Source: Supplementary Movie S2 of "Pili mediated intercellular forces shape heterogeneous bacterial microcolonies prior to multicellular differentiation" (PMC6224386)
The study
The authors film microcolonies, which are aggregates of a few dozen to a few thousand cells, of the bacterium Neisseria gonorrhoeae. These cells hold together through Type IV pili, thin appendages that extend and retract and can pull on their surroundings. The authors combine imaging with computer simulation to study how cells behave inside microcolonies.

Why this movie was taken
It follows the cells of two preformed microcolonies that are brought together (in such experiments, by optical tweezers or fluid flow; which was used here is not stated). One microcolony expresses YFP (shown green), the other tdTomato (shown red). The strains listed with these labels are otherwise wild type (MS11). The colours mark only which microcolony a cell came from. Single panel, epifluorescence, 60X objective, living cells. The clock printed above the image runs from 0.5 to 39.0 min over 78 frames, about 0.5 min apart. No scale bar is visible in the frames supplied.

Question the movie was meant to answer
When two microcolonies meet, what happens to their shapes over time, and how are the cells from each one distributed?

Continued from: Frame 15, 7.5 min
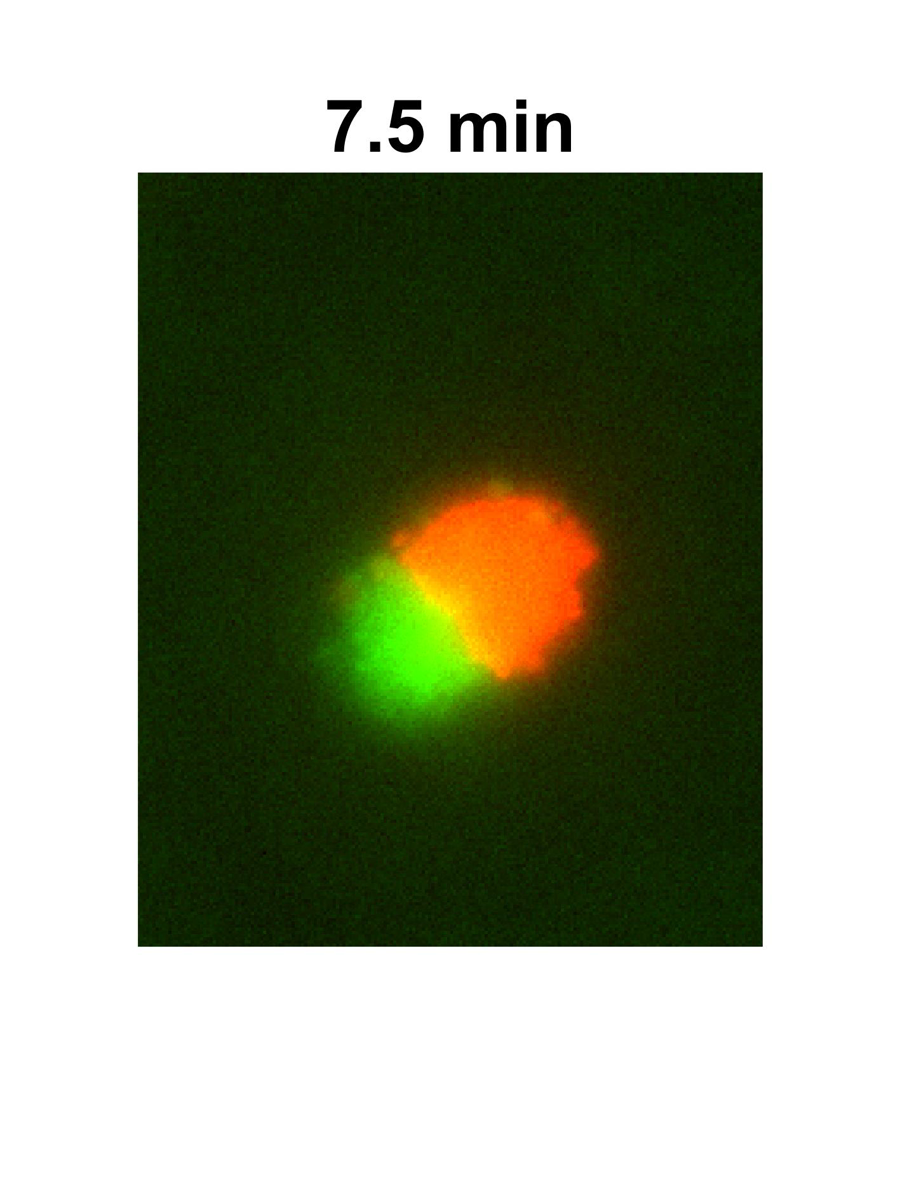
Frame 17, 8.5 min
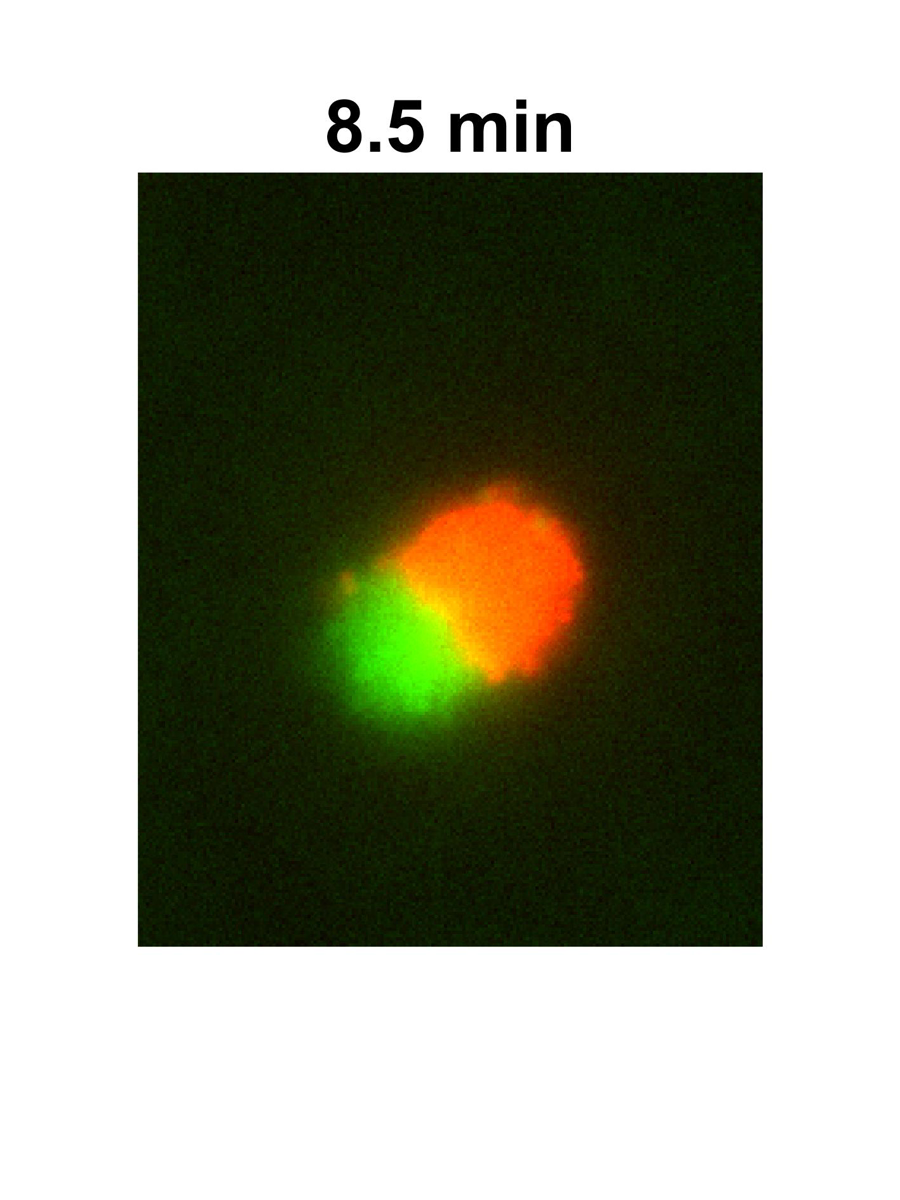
The tdTomato colony continues to round up through local movements at its surface, while the pair as a whole still holds a two-lobed shape. Over this minute the protrusions and indentation along its flank away from the YFP colony give way to a smoother curve, already softer by 8.0 min. Retracting pili probably pull outlying cells inward, where they can bond with more neighbours, which is how an active aggregate could mimic surface tension. A slight tilt could also hide protruding cells.

The small bud at the junction's upper corner also merges into the outline, leaving a smoother taper onto the YFP side, probably the start of the notch filling in. The junction is otherwise unchanged, and its narrow overlap band gives no sign of deep mixing.

A tdTomato speck on the YFP rim sharpens again in about the same place. It may be the long-lived speck or the cells that left the junction, but either way it fits adhesion between colonies. The YFP specks on the tdTomato rim also remain.

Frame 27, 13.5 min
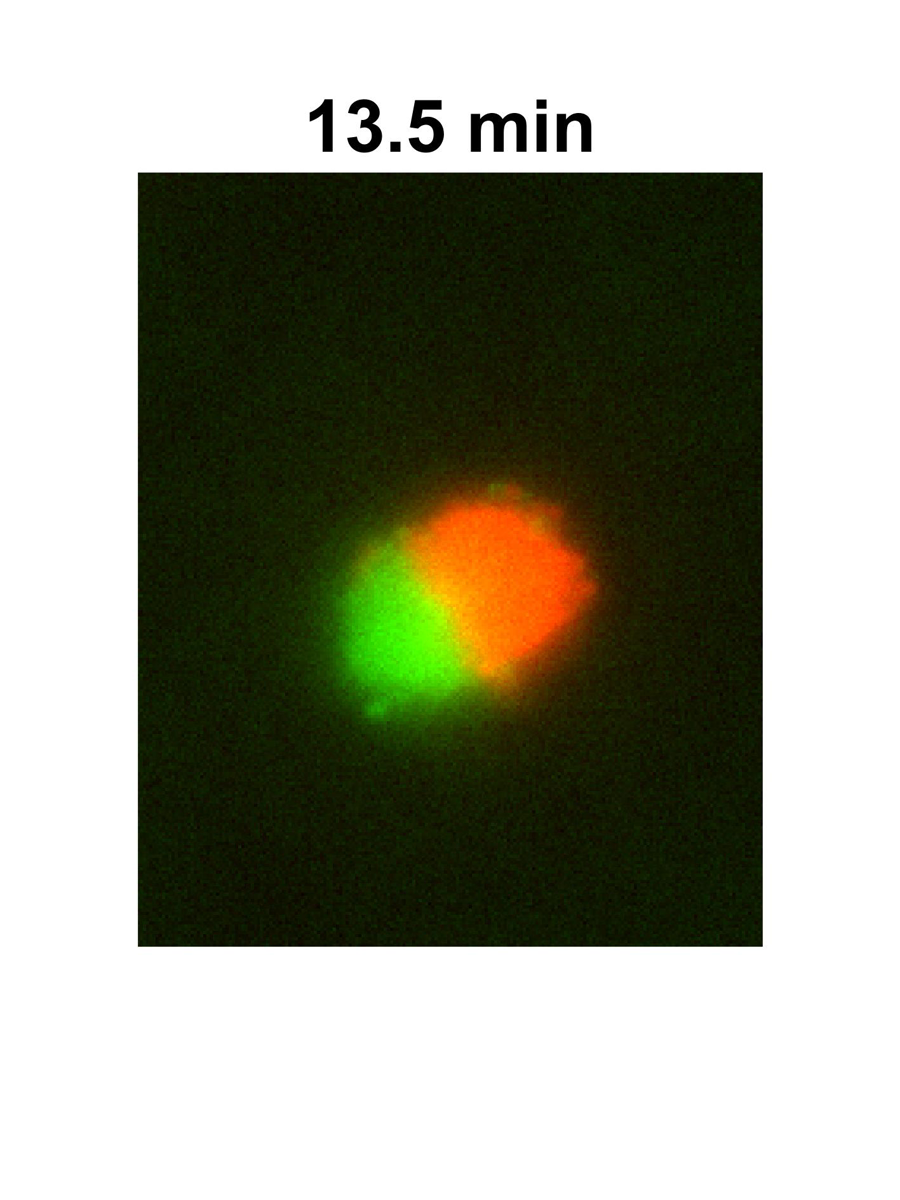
The junction is widening as the YFP colony spreads along the tdTomato colony, although the pair as a whole hardly rounds up and its surface stays restless. The notch at the junction's upper corner, next to the earlier tdTomato bud, fills with YFP signal by 9.5 min, partly reopens around 10.5 min, and is fuller again by 13.5 min, so the bonded front now slightly exceeds the YFP colony's original diameter. Pili pulling across the notch would probably draw cells in there, gaining them neighbours. The junction and the pair's long axis have also turned together by roughly 10°, so rotation or tilt could account for part of the filling.

Rounding is not steady. From 10.0 min tdTomato cells form a protrusion at that colony's far side, making the dome angular again. A YFP bud, probably one or a few cells, persists at the opposite end from 10.5 min. By 11.5 min two tdTomato specks lie on the YFP rim, one near the junction and one farther along; by 13.0 min the farther one has moved back toward the first, and at 13.5 min they are blurred together. Cells or pairs are probably crawling along this surface on pilus bonds, though the farther one may only have come into focus. The narrow overlap band still gives no sign of deep mixing.

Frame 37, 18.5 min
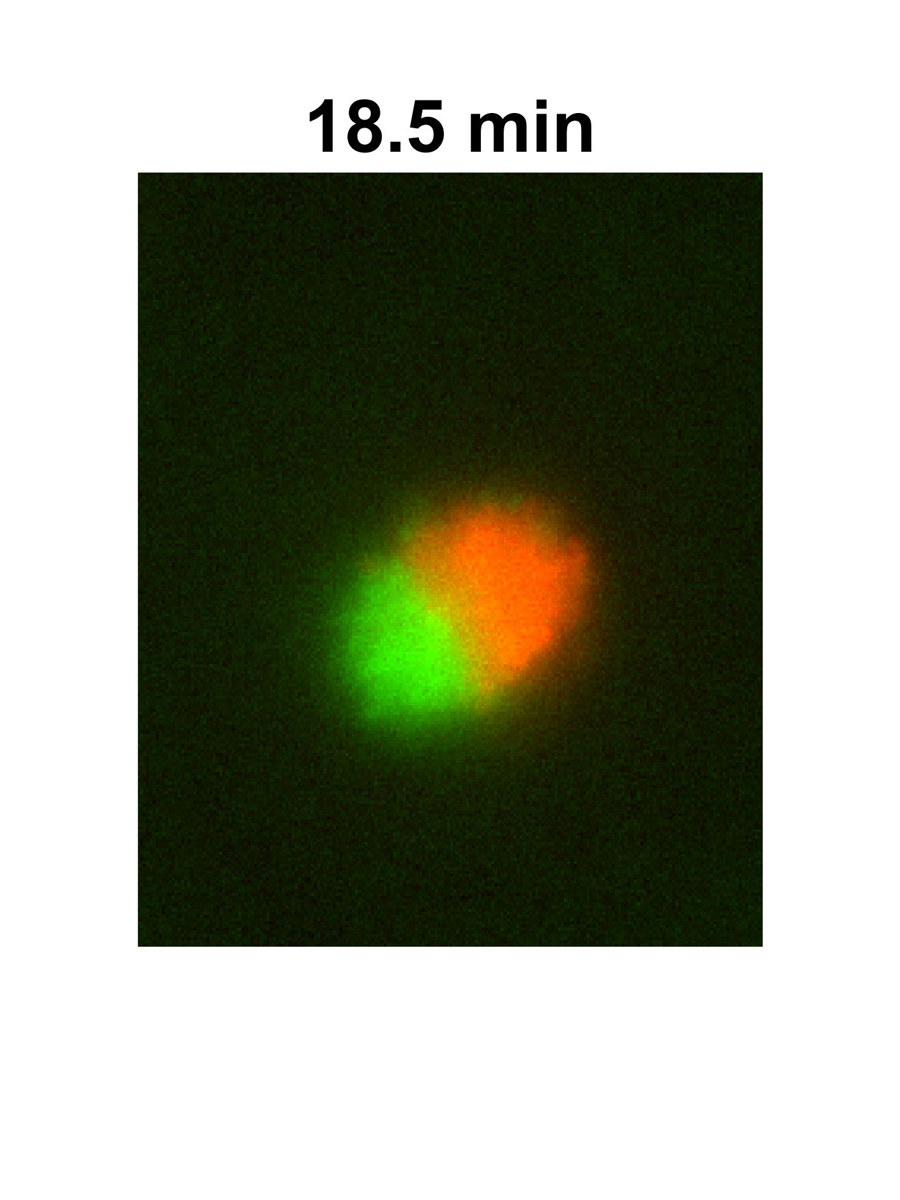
The joined colonies are approaching a common outline, mainly because outlying cells are being taken into the surface, while each population keeps its own side. Overall proportions do not change in these 5 min: the pair stays about 1.4 times as long as wide, so smoothing of the surface runs ahead of rounding of the whole. In simulations, fast closure of the contact is likewise followed by a much slower relaxation toward a sphere (PMC8132470). The YFP bud at the far end first becomes a taper, and by 18.5 min is only a blunt corner. The edge where the two colonies meet below the junction is now nearly continuous. Pili retracting from these cells would probably pull them toward places with more neighbours, though the blurrier rim could also hide small protrusions.

The tdTomato protrusion does not simply shrink: it sharpens, breaks into faint specks around 15.0 min, re-forms, then appears as a bud nearer the upper rim at 17.5 min before blunting. Cells there probably keep losing and regaining bonds. tdTomato signal also persists on the YFP shoulder, and YFP specks on the tdTomato rim.

The junction looks more diffuse at 18.5 min, especially near its ends. Local exchange is possible, but defocus or tilt could explain it, and no deep mixing is evident.

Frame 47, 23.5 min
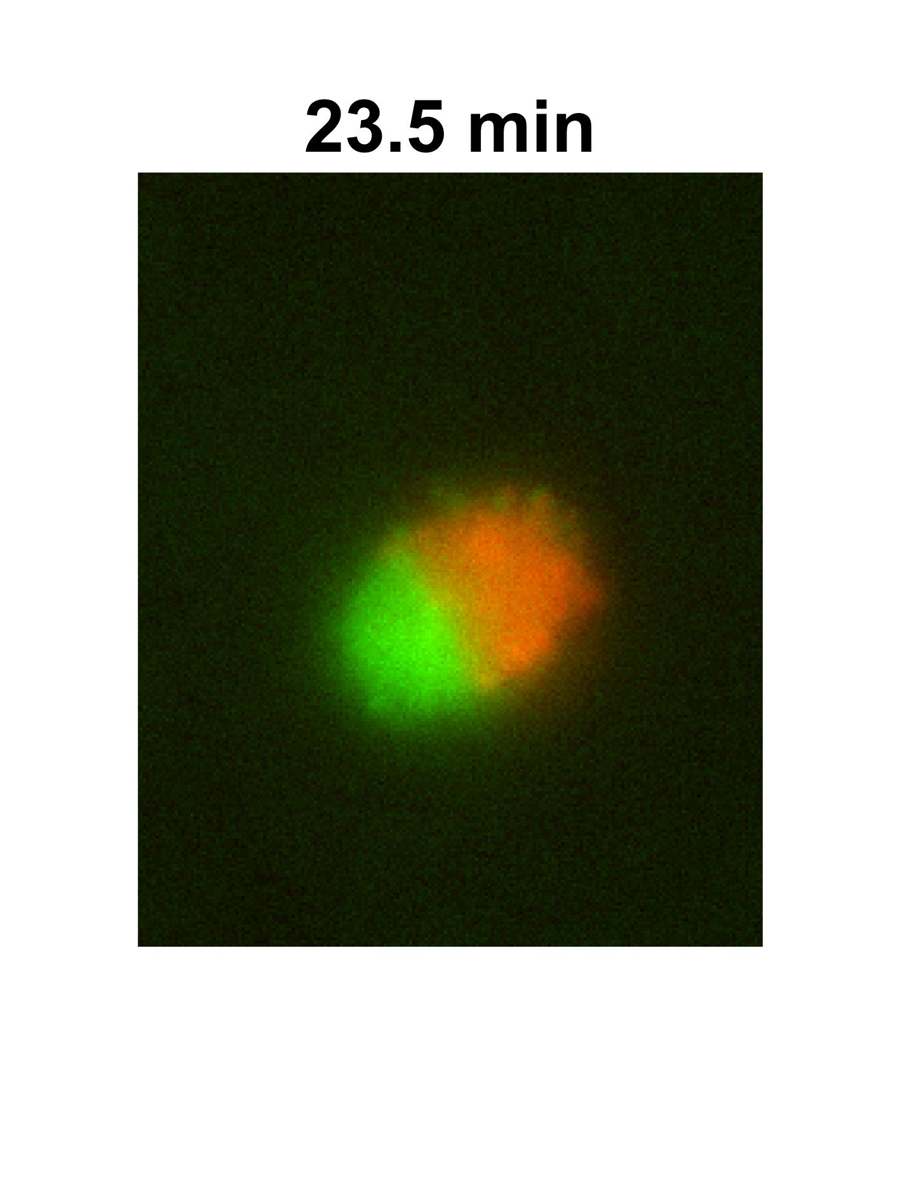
The two populations now share one nearly continuous, elongated surface but remain side by side, so their outline has merged well ahead of any mixing of cells. The pair's overall proportions hardly change over these 5 min, suggesting that further rounding is slow. The junction stays fairly straight and keeps about the softness it had at 18.5 min, neither sharpening again nor spreading further; defocus or a little local exchange could each account for that. Crowded pilus bonds probably hold most interior cells on their own side, although exchange between cells of the same label would not be seen.

Surface cells remain more mobile. A YFP speck sits at the tip of the tdTomato protrusion at 19.5 min but is gone from there in the next YFP image at 20.5 min, while the protrusion persists as a blunt point. At 21.5 min a YFP cluster juts out from the tdTomato colony's upper rim; by 22.5 min it has been drawn close, and by 23.5 min small YFP and tdTomato buds form a row there. They may be weakly held cells moving over the surface, or attached cells coming into focus. The tdTomato dimming is probably photobleaching rather than cell loss.

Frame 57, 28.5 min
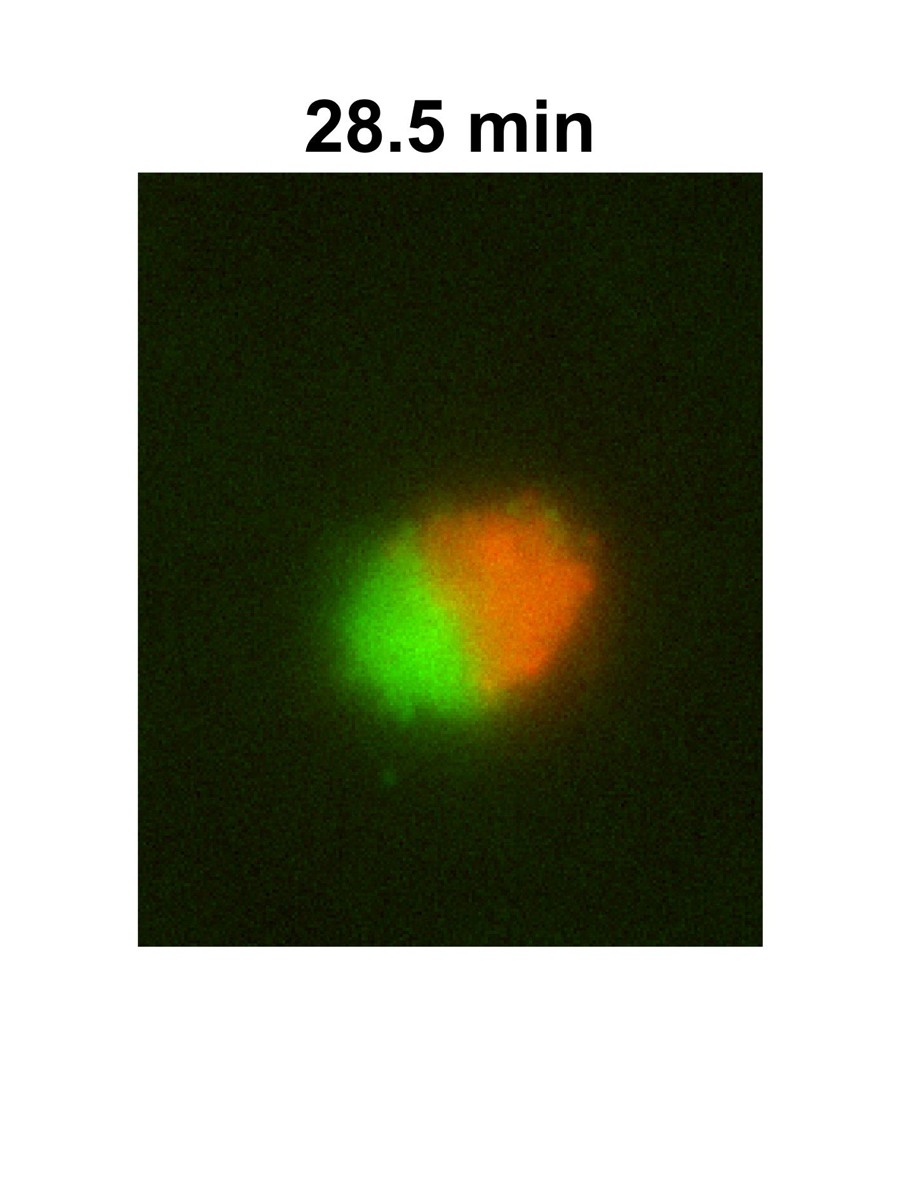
The merged aggregate is still remodelling and has rounded slightly: its width rises from about 71% to 74% of its length in 5 min, and the junction between the populations lengthens by several per cent. The YFP signal spreads along the upper shoulder as this happens, while the junction keeps its direction to within a few degrees. Pili may be drawing cells in along the flanks, although tilt could also contribute. The boundary remains coherent, with no sign of deep mixing, so the body can change shape without its two populations interpenetrating.

The tdTomato protrusion is sharp around 25.5 to 26.0 and again at 27.5 min, then blunts, while the neighbouring flank straightens, so local pulling probably still competes with rounding. Specks persist along the upper rim, but their row thins nearest the junction.

A YFP bud appears on the lower rim by 25.5 min and remains there at 28.5 min, when a separate YFP speck lies beyond it. That speck is therefore not simply the bud detaching; it may be a loose cell drifting into focus.

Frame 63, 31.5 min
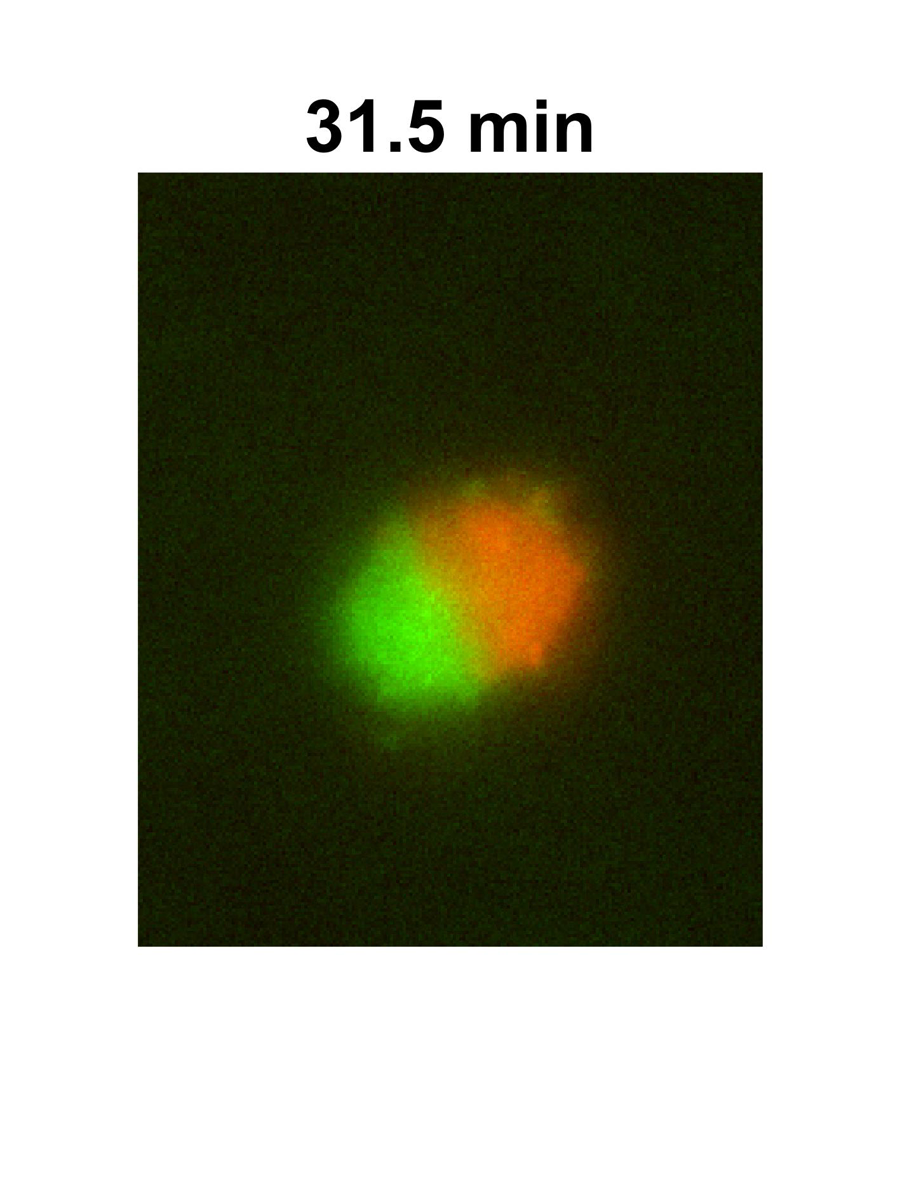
The aggregate changes little in shape over these 3 min: it stays about three-quarters as wide as long, and the boundary between the populations keeps its place and direction. Most cells therefore remain on their side of origin, although any exchange between cells of the same label would be invisible. The spread of YFP signal along the upper shoulder has lasted but not clearly progressed.

Most change is again at the surface. The tdTomato protrusion ends as a broader, blunter point, while that colony's lower corner alternates between taper and knob, consistent with uneven pilus pulling. YFP specks on the upper rim gather into a more prominent cluster by 31.5 min, still attached but apparently not taken into the interior; a focus change may make them stand out more.

The YFP speck below the aggregate disappears at 29.5 min, and one is visible nearer the rim from 30.5 min. If it is the same cell, pili may be drawing it in. Another speck appears briefly far away, however, so loose cells drifting through focus are an equally plausible source.

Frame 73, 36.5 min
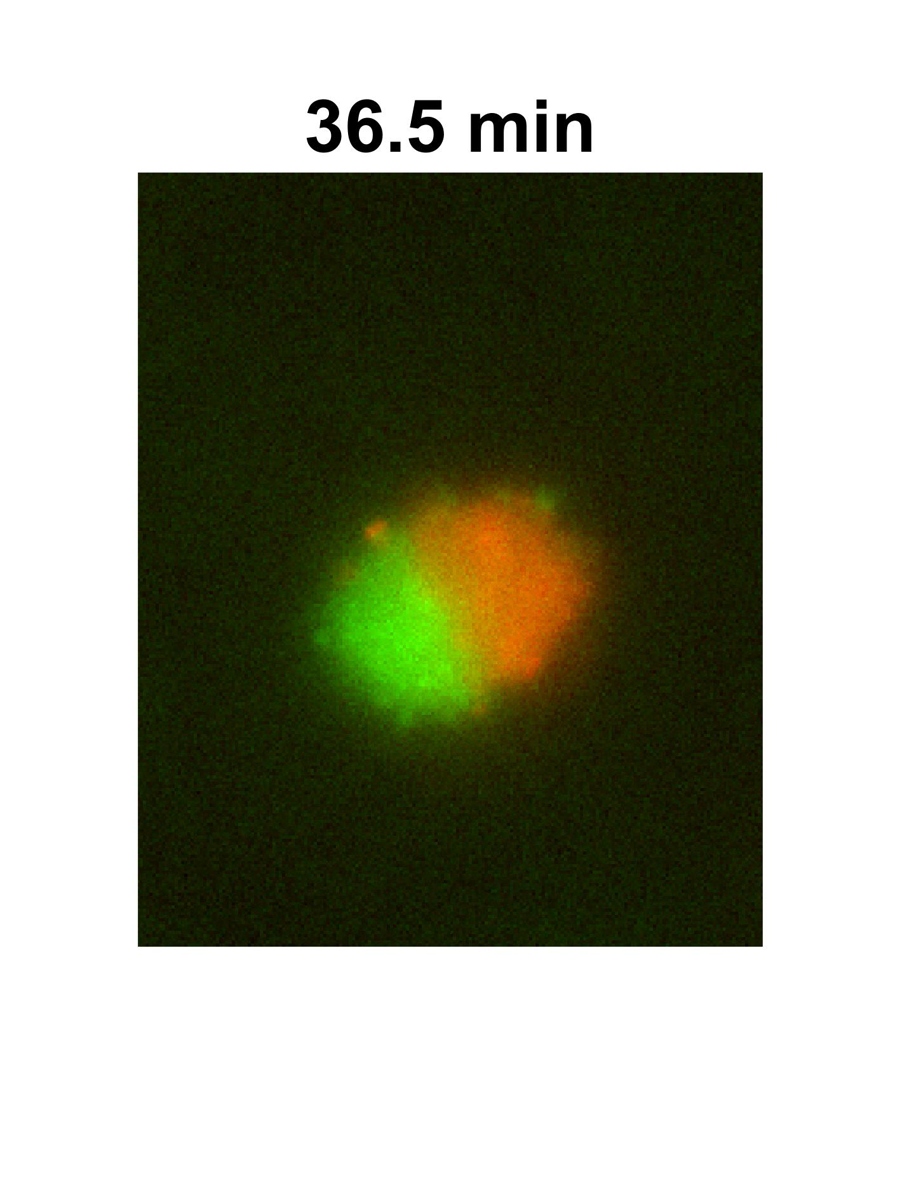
The aggregate appears to be capturing a loose cell while it slowly rounds up. Its width rises from about 74% to 76% of its length, yet the junction stays coherent, with no clear sign of deep mixing, so rounding continues without the two populations merging. Tilt or defocus could account for part of so small a change.

A free tdTomato speck, probably one cell or a diplococcal pair, is sharp beyond the upper rim at 34.0 min, about one YFP colony diameter from the YFP shoulder, and blurs out of focus by 35.0 min. At 35.5 min a sharp tdTomato speck sits on that shoulder, and it is still there at 36.5 min. A faint speck had been there since 32.0 min, but the newcomer is several times brighter and about as bright as the free cell, and the faint one remains visible beside it. Arrival of the free cell, bound and perhaps pulled in by pili, is therefore more likely than an attached cell coming into focus.

Another tdTomato speck, clear farther along the YFP rim from 33.0 min, also stays roughly in place, supporting adhesion regardless of origin. The YFP cluster on the tdTomato rim shrinks to a small bud, through rearrangement or defocus.

